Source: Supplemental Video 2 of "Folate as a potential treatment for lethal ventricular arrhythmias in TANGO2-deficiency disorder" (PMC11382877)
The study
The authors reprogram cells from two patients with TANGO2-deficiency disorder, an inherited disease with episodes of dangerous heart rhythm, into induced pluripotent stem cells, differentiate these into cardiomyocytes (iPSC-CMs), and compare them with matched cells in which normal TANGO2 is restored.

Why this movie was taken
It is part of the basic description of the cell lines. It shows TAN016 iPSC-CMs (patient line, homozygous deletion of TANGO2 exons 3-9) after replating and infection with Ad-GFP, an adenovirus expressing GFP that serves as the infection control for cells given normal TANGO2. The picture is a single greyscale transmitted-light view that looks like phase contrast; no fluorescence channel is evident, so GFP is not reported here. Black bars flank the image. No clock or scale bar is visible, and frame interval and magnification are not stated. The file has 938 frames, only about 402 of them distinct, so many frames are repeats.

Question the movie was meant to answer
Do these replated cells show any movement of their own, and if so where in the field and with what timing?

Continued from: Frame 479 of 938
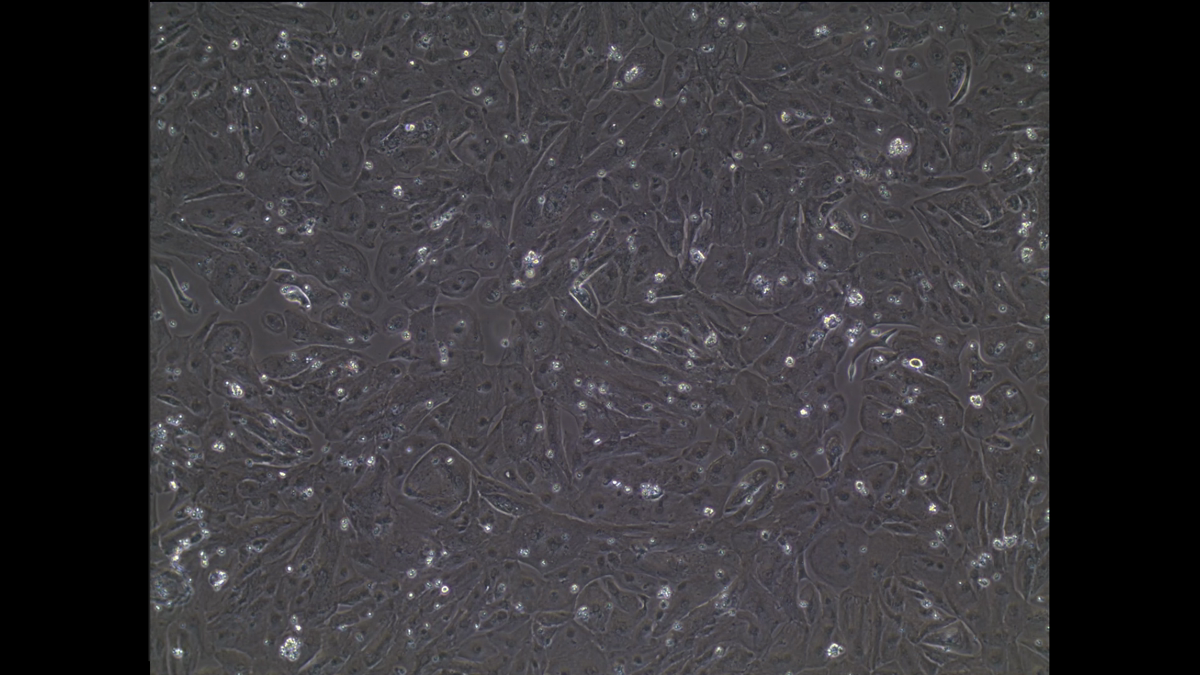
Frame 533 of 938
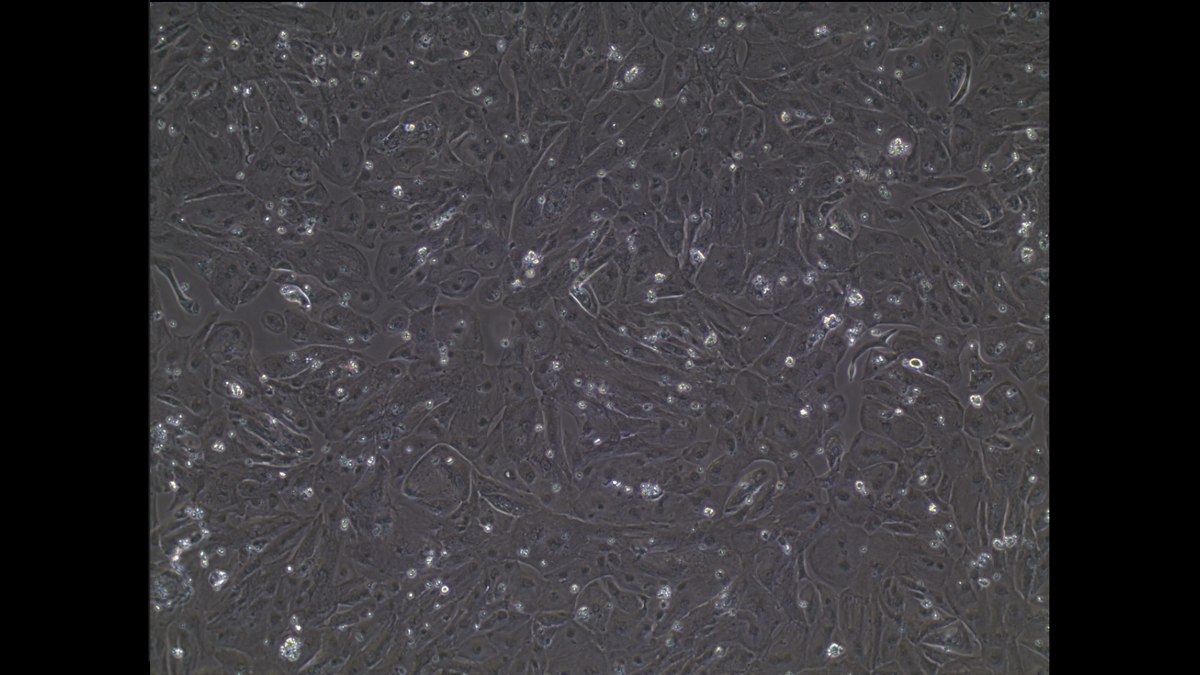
The myocytes remain at rest. By frame 533 it is 158 frames since the third beat began, slightly longer than the two earlier intervals, so the next beat is late, though only by a small amount. No sheet-wide shortening occurs. The slender parallel cells, the spindle-shaped cell on the flank of the large rounded cell and the processes spanning the cell-free gap keep their resting positions.

A small lengthening of the pause is common in spontaneously beating myocytes, because the time taken to reach threshold varies from cycle to cycle. Nothing here points specifically to TANGO2 loss or to arrhythmia. Some loose bright particles have drifted across cells since the start of the movie, including one below the rounded cell; their motion does not keep time with the beat and says nothing about contraction. The cells themselves stay attached.

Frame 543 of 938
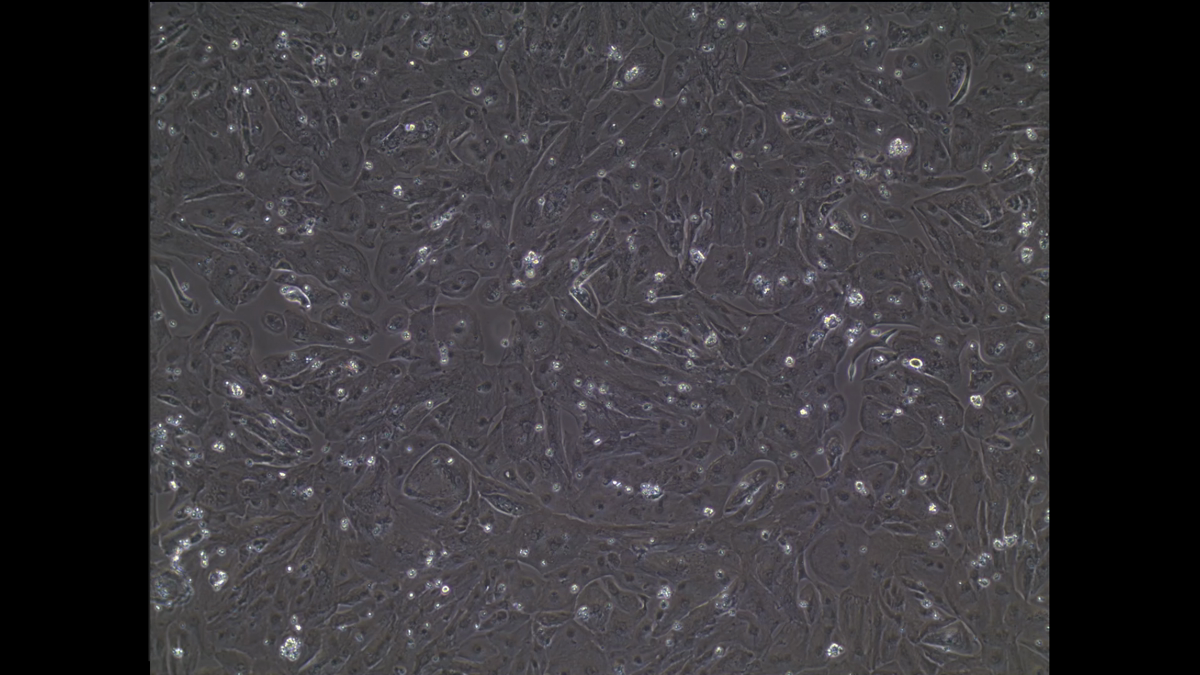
The myocytes start their fourth beat. After rest to about frame 537, cells throughout the layer shorten at about frame 539 and are still approaching peak at frame 543. The slender parallel cells, the flat area between them and the fan, and the spindle-shaped cell on the flank of the rounded cell all move as in the first three beats.

The crisper cytoplasm in many cells at the end of the interval comes at least partly from this shared contraction. A refresh of the compressed image coincides with the onset and sharpens texture too, but it would not shift cells in the same site-specific directions as before.

This beat comes about 164 frames after the third, compared with 156 for the earlier two intervals. The timing has lengthened by about 5%, while the cells involved and their amount of movement are similar. This is modest variation, probably in the pacemaking depolarization.

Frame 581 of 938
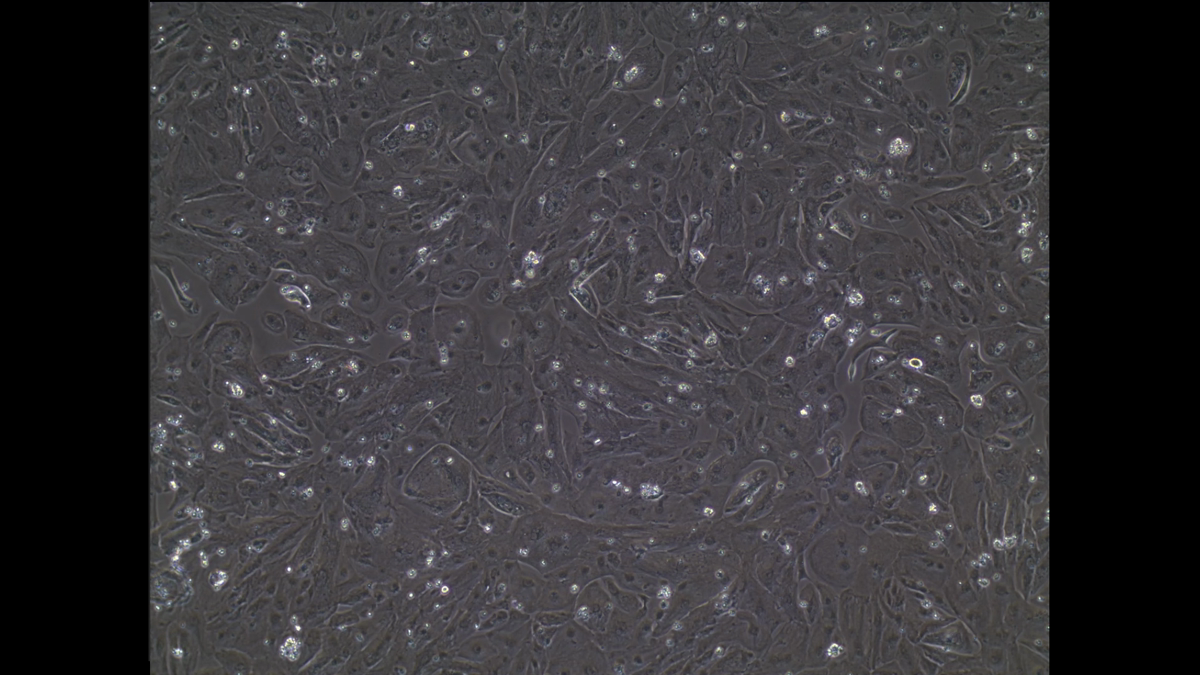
The myocytes reach the peak of the fourth beat and relax. Shortening is greatest at about frames 545–551, falls below half between frames 565 and 567 and is almost gone by frame 581. Cytoplasmic texture softens in many cells over the same time, which fits the sheet returning to resting length together.

The large rounded cell and its spindle-shaped neighbour respond differently. The spindle-shaped cell shifts clearly on its flank, while the rounded cell's outline barely moves. The spindle-shaped cell may therefore be a myocyte, pulling against a non-contracting or very firmly attached neighbour. Only staining could identify them.

The relaxation again lasts about 40–45 frames from onset, despite the slightly longer pause before this beat. The pause can thus vary with little visible change in the contraction that follows.

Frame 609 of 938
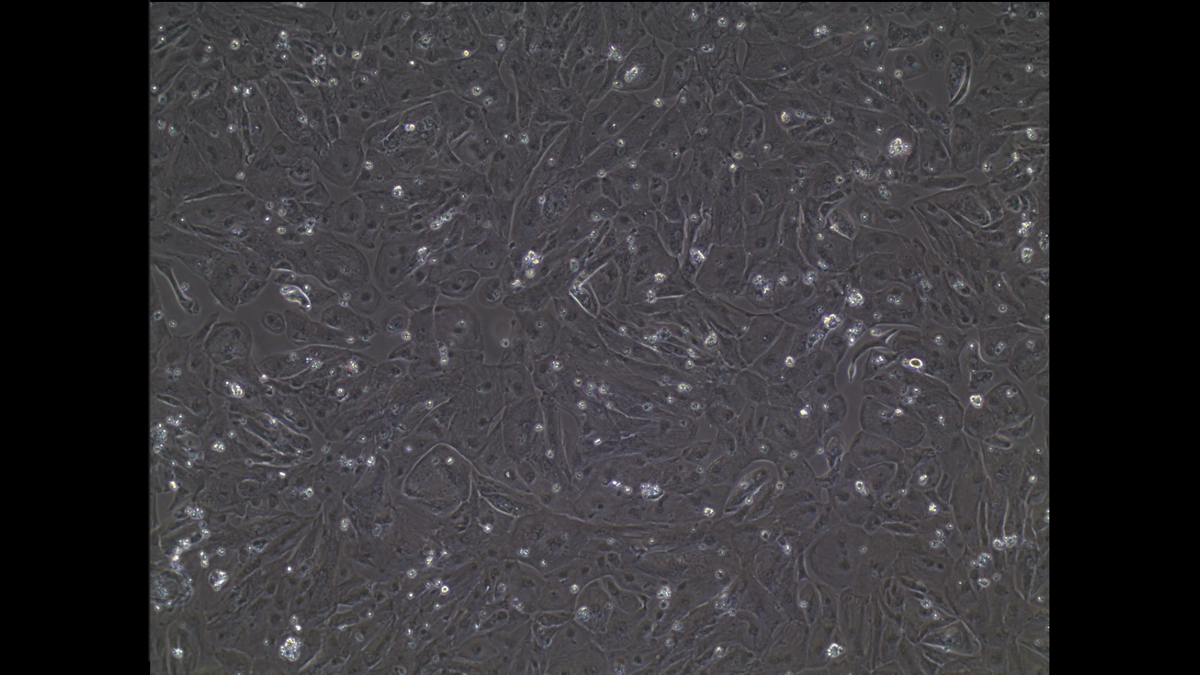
The myocytes settle after the fourth beat and return to rest. Many sites sit slightly beyond their resting positions at about frames 589–597, then drift back by about frame 609, the same small overshoot seen after the earlier beats. The slender parallel cells and the spindle-shaped cell on the flank of the rounded cell have returned to where they were before the beat.

The overshoot recurs at one phase of the cycle, so it is probably elastic recoil of the attached layer and not a separate contraction in the opposite direction. No second shortening follows the beat closely, so there is no sign of a sheet-wide early extra beat. The contraction leaves no lasting displacement of the cells, which suggests that their adhesions hold under the load.

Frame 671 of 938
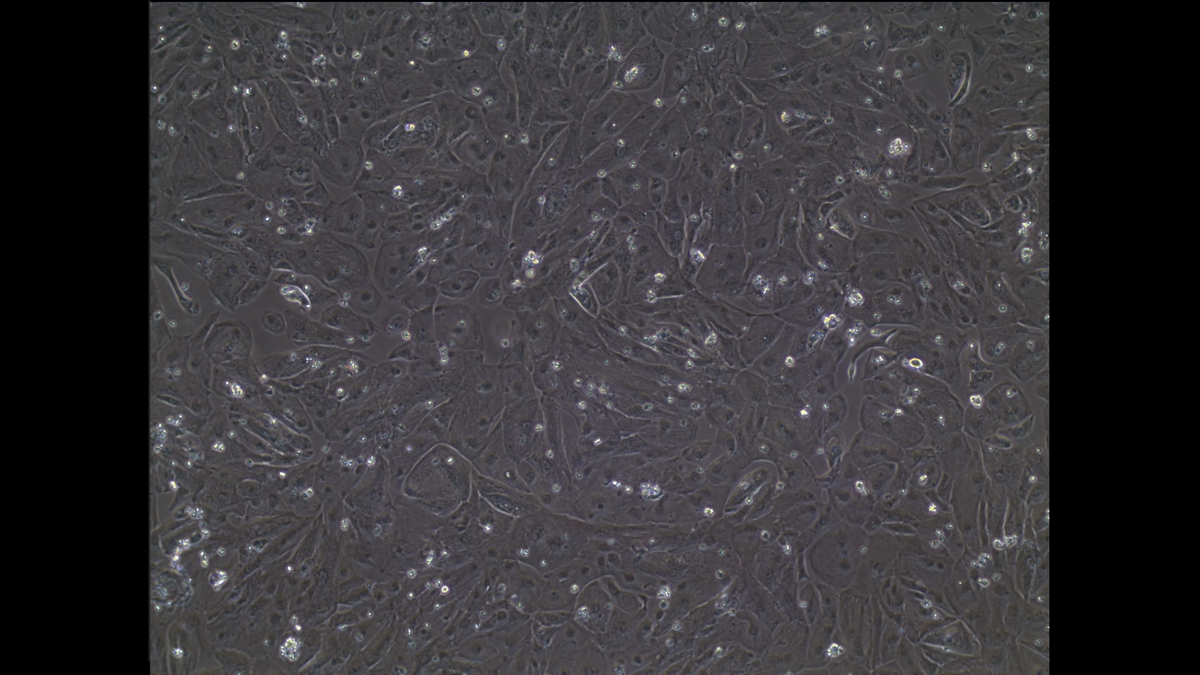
The myocytes are in diastole across the sheet, with no coordinated shortening from frame 609 to 671. Along the narrow channel, the curved, slender cells and the oval cell with refractile contents stay at rest, as does the long, thin process between the broad cells.

Two small spots move on their own during this pause. A granular cell away from the channel stirs at about frames 622–630, and at about frames 650–671 a bright body and the granular material on the flat cell below the central bundle shift. Both sites also move in the beats, and both have moved weakly between beats before. A local contraction from calcium release confined to one cell is possible, but phase contrast cannot show calcium, and passive particle movement is not excluded.

Neither movement spreads. These local events at irregular times therefore do not set the sheet's rhythm, at least in this pause.

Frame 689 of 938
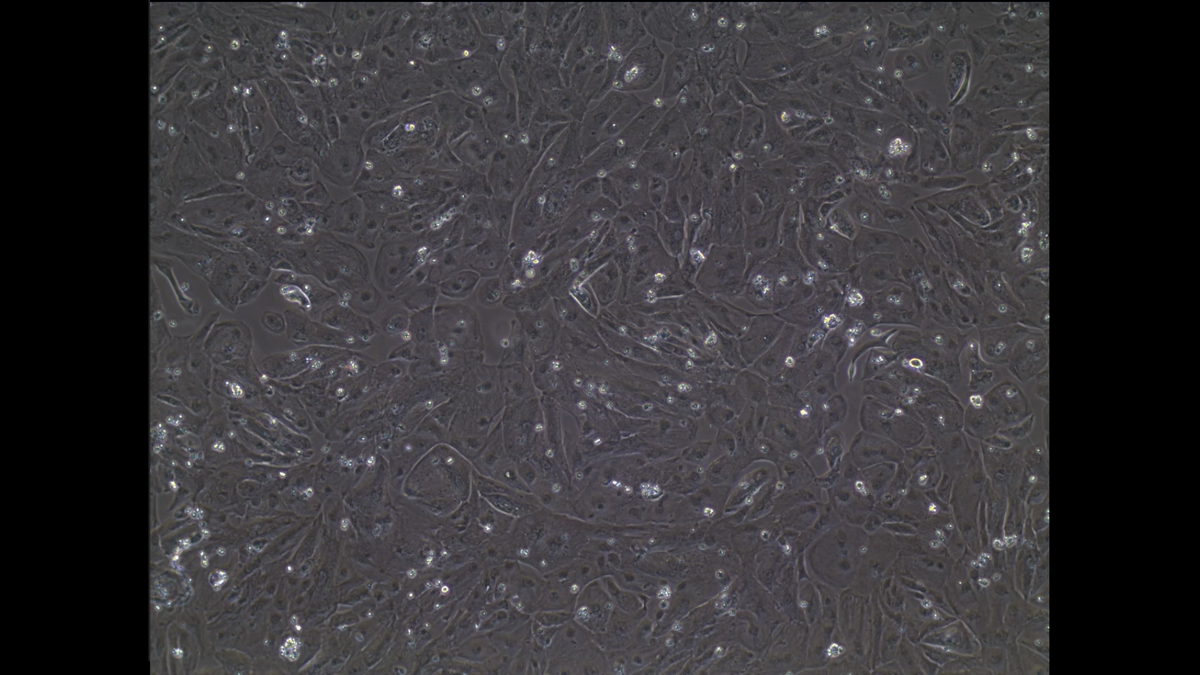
The myocytes rest through this short interval. Along the narrow channel, the curved, slender cells with free edges and the oval cell with refractile contents, which are displaced in each beat, stay at their resting positions, and the broad cells beside them do too.

At frame 689 it is 150 frames since the fourth beat began. The shortest interval so far is 156 frames, so stillness here is the expected end of diastole and not a loss of activity. The small movement of the bright body below the central bundle has subsided by now, without starting a beat. Membrane potential is not reported, so an approach to threshold is only an inference.

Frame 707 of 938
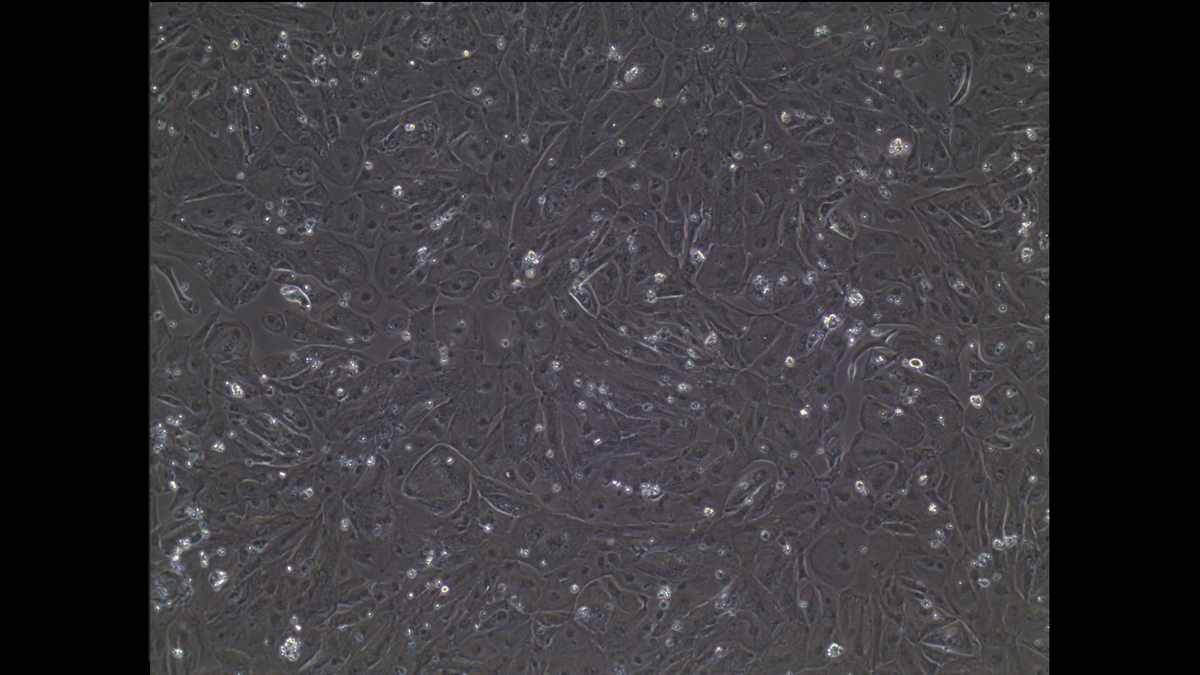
The myocytes are at rest for almost all of this interval, now 168 frames after the fourth beat began. This is the longest pause so far, compared with intervals of 156, 156 and about 164 frames. At frame 707 some sites show the faintest displacement in their beating direction, probably the first sign of a new contraction.

The slender parallel cells, the spindle-shaped cell on the flank of the rounded cell and the fan otherwise hold their resting positions. The intervals between beats have lengthened by several per cent over the movie, so whatever paces the sheet has slowed slightly. Cooling on the microscope stage or normal beat-to-beat variation could explain this, and the movie cannot attribute it to TANGO2 loss.

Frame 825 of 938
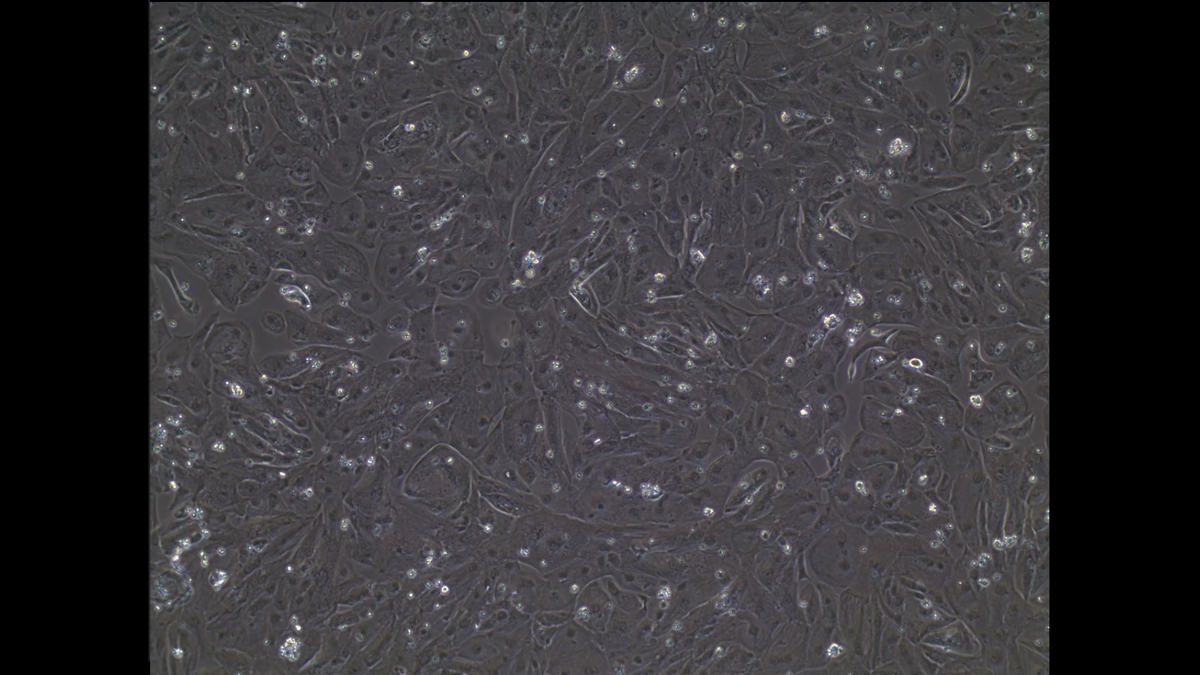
The myocytes beat a fifth time. Shortening becomes clear at about frame 709, about 170 frames after the fourth beat, peaks at about frames 717–727, falls below half at frame 737 and is complete by about frame 755. After the usual small overshoot, the sheet rests from about frame 790 to 825.

The same cells contract in the same directions as before: the slender parallel cells slide along their length, the spindle-shaped cell shifts on the rounded cell's flank, and the granular area between the slender cells and the rounded cell changes with them. Crispness there follows the contraction. This beat begins without a whole-image refresh, so image encoding cannot be its cause.

The part of the field recorded higher in the image leads slightly at onset, as in the earlier beats. The delay is within about one camera refresh and has no sideways component, so it could come from line-by-line camera readout and does not locate a pacemaker.

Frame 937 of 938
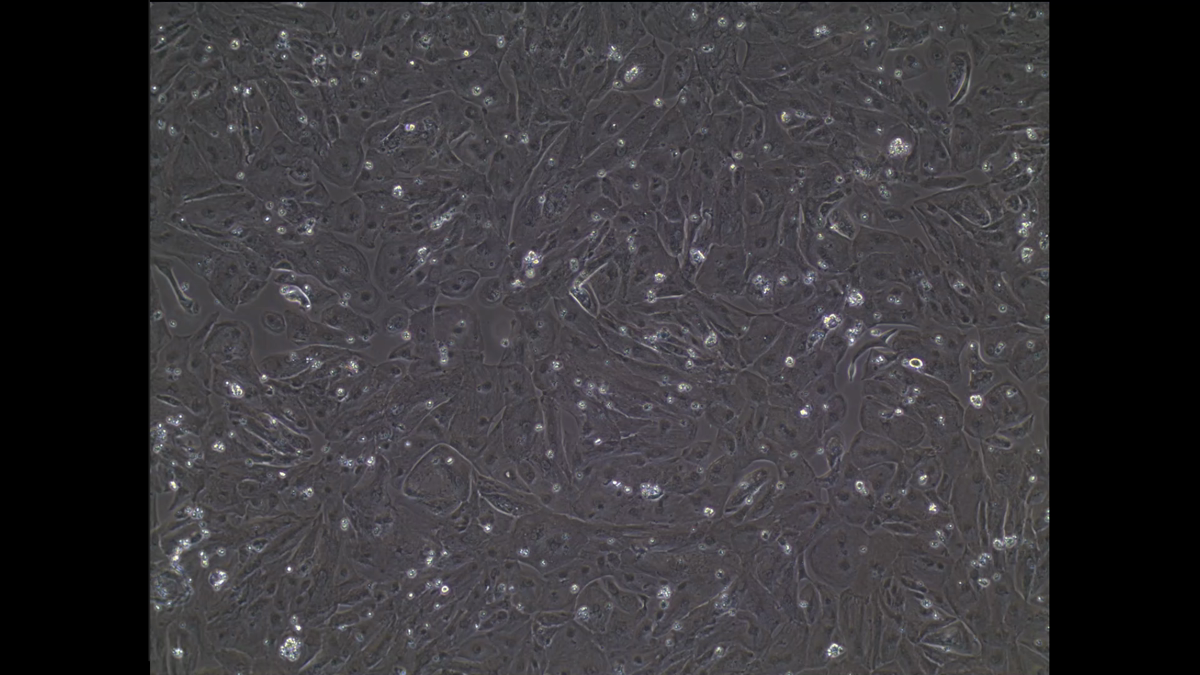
The myocytes beat a sixth time after resting to about frame 869. Many cells shorten at about frame 871, about 162 frames after the fifth beat, stay near peak from frame 879 to 891 and are back at rest by about frame 917. A slight overshoot follows and has nearly settled by frame 937. Beside the narrow channel, the oval cell with refractile contents and the curved, slender cells move with the beat, whereas the broad flat cells move much less.

These patient cells therefore contract rhythmically: six beats, 156–170 frames apart, with closely similar amplitude and no extra or skipped sheet-wide beat. The shared onset points to a common depolarization, probably spread through gap junctions. Non-moving flat cells are probably non-myocytes, or myocytes too spread to shorten.

The real rate is unknown without a frame interval. Regular beating does not exclude a TANGO2-related defect, which may need stress, pacing or voltage recording to appear.

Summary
Replated patient iPSC-CMs form an attached, nearly continuous layer that beats rhythmically. Many cells shorten together six times, starting at about frames 63, 219, 375, 539, 709 and 871, with rest between. Each beat rises abruptly, falls below half of its peak about 28 frames later and is over in about 45 frames, often with a slight elastic overshoot. The same cells move in the same directions each time. Most move by about a pixel or less, so the beats are easy to miss when still moments are compared.

In other iPSC-CM cultures, spontaneous depolarization triggers calcium entry and release, sarcomeres shorten, and gap junctions spread the beat. That probably happens here, but only the movement is visible. Ad-GFP does not restore TANGO2, so these patient cells can contract without it.

The cells hold their attachments through every beat, with no visible migration or retraction. Most bright bodies stay attached, and some ride on contracting cells and return; a few small particles drift freely.

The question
Yes, the cells move on their own, as far as the movie shows: no stimulus is evident. Movement is spread over much of the field. It is strong in the slender parallel cells beside the large rounded cell, the spindle-shaped cell on its flank, the oval cell beside the narrow channel and several groups near the field's edges. Very broad flat cells beside the channel move little.

The intervals are 156, 156, about 164, about 170 and about 162 frames, which is fairly regular with no extra or skipped sheet-wide beat. The real rate is unknown because the frame interval is not stated. All sites start within about one camera refresh, so the beat is effectively shared, and neither a site of origin nor a direction of spread can be resolved. A slight lead toward one edge of the image could be camera readout.

The companion movie of the same patient cells given normal TANGO2 also shows six beats, 158–196 frames apart. Two single movies cannot show whether TANGO2 changes the rhythm.

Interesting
1. Cells separated by almost motionless flat cells still beat together. Coupled myocytes could bridge the gaps, or the flat cells could conduct without contracting. I am sure of the shared timing but not of the path. Fast voltage imaging, with troponin T, vimentin and connexin-43 staining of the same field, would test this.

2. Two small sites stir weakly between beats, at irregular times: a granular cell (about frames 319–335 and 622–630) and a spot below the central bundle (about 195–215 and 650–675). Local calcium release that fails to spread is possible, and would matter in a disease with dangerous heart rhythms, but moving debris could do the same. Confidence is low. Calcium imaging in patient and restored cells would separate these.

3. Some beating cells, including the oval cell beside the channel, hold refractile or granular contents. These could be lipid droplets, which would be notable given TANGO2's link to lipid metabolism (PMC11179719), but vacuoles or stress are equally possible. Confidence is low. Neutral-lipid and lysosome dyes in patient and restored cells would test this.

